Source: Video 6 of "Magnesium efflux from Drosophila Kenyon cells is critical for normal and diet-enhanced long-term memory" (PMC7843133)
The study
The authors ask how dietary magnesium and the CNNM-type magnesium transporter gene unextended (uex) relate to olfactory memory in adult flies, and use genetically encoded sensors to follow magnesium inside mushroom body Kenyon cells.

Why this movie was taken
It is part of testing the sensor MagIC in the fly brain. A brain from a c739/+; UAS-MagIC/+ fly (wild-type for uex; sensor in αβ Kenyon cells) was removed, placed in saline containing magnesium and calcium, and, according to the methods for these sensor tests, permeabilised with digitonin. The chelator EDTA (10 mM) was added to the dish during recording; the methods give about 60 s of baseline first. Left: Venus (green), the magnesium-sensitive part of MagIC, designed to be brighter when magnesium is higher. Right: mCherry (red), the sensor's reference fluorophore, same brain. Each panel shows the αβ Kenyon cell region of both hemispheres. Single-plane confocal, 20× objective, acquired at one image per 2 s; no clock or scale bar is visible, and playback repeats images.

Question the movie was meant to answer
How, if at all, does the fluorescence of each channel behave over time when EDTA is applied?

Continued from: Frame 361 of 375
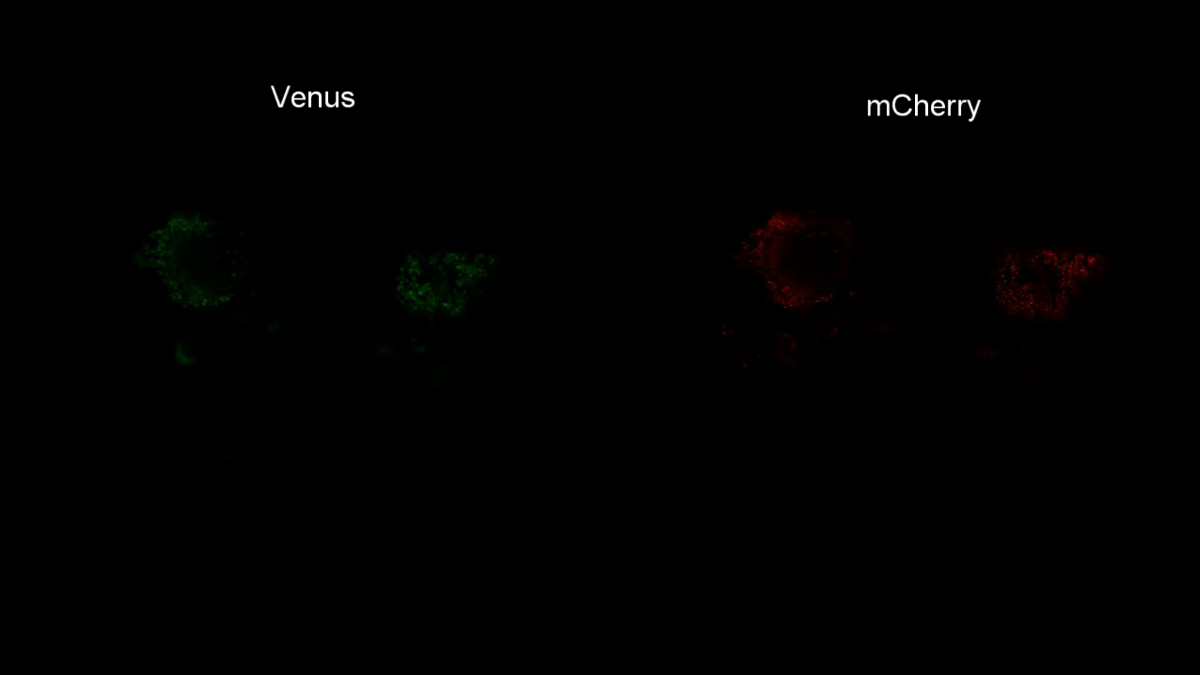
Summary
The αβ Kenyon cells carry MagIC, whose Venus part should brighten with magnesium while mCherry reports sensor amount and position. Digitonin presumably made their membranes leaky, letting EDTA in the bath draw magnesium out. Without a clock, and with images repeated in playback, I time events by frame; only about six distinct images precede the EDTA label, fewer than a 60 s baseline at 2 s per image would give.

At frame 1 Venus is strong in somata and in the smoother calyx neuropil or neurites. It starts falling two or three images after the EDTA label appears. By frame 41 neuropil of the larger profile has lost over a third and somata less than a fifth; by frame 68 Venus overall is near half, and by frame 113 near a third. The fall slows by frame 158 but never becomes flat, and 10 to 13% remains at frame 361, without rebound. This course fits a shrinking exchangeable magnesium pool, probably limited by mixing, diffusion and buffers. mCherry keeps its soma pattern but declines throughout after EDTA, to about half, so much sensor apparently stays in place while the reference itself is not constant.

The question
After EDTA, Venus falls about eightfold to tenfold in both hemispheres, fast at first and then slowly. mCherry is flat at baseline and then falls slowly, by 16 to 18% at frame 68 and about half at frame 361. The ratio therefore drops to about 0.6 by frame 68 and to 0.2 to 0.26 by the end. The movie answers the descriptive question clearly: frames 1, 41 and 68 show the steep, mainly Venus fall, 113 and 158 the slowing, and 251 to 361 a tail in which both channels decline.

It only partly answers whether magnesium loss is the cause. Early on, mCherry soma granules lose less than a tenth while the neuropil's mCherry falls with Venus, suggesting spill or energy transfer from Venus; tandems of circularly permuted Venus and mCherry do transfer energy (PMC1995760). Bleaching, sensor escape and focus may explain the slower part. In the companion movies without chelator, mCherry falls about 5 to 10% after magnesium and about a fifth over 830 s with forskolin, so its loss is larger here, although settings may differ. Added magnesium makes Venus rise by about 50 to 70% in its movie, the opposite direction. Calcium chelation, acidification and some Venus-specific bleaching remain possible. Display saturation affects a small part of the baseline signal. There is one brain and no vehicle control here.

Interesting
1. Neuropil or neurites lose Venus before somata and end with about 6% of their start, against about 17% in somata. Somata below saturation lag too, and the ratio differs in the same direction, so the lag is real in this plane. Thin processes may drain faster, but spill between channels and out-of-focus light could contribute (moderate confidence). Record spill-corrected Venus/mCherry ratios by compartment and vary digitonin exposure.

2. mCherry is more granular than Venus at baseline, and the neuropil is relatively weak in it. Degradation-resistant mCherry may accumulate in lysosomes where Venus is quenched; mCherry resists acid quenching and can be cleaved from fusion partners there (PMC3931630). The ratio would then partly report sensor processing. The difference is clear, but its cause is uncertain. Test with lysosome markers, pH clamping and a magnesium-insensitive Venus–mCherry fusion.

3. Beside the larger cluster, small bodies lose over four fifths of their Venus by frame 158 while their mCherry is unchanged, the cleanest separation of the channels. A nearby crescent, visible in both channels, behaves differently: it keeps about a quarter to a third of its Venus and only about 40% of its mCherry. It could be a neurite bundle with slow exchange, contain autofluorescence or be shifting in focus (low confidence). Image z-stacks and sensor-free brains, then restore magnesium to see which structures recover.

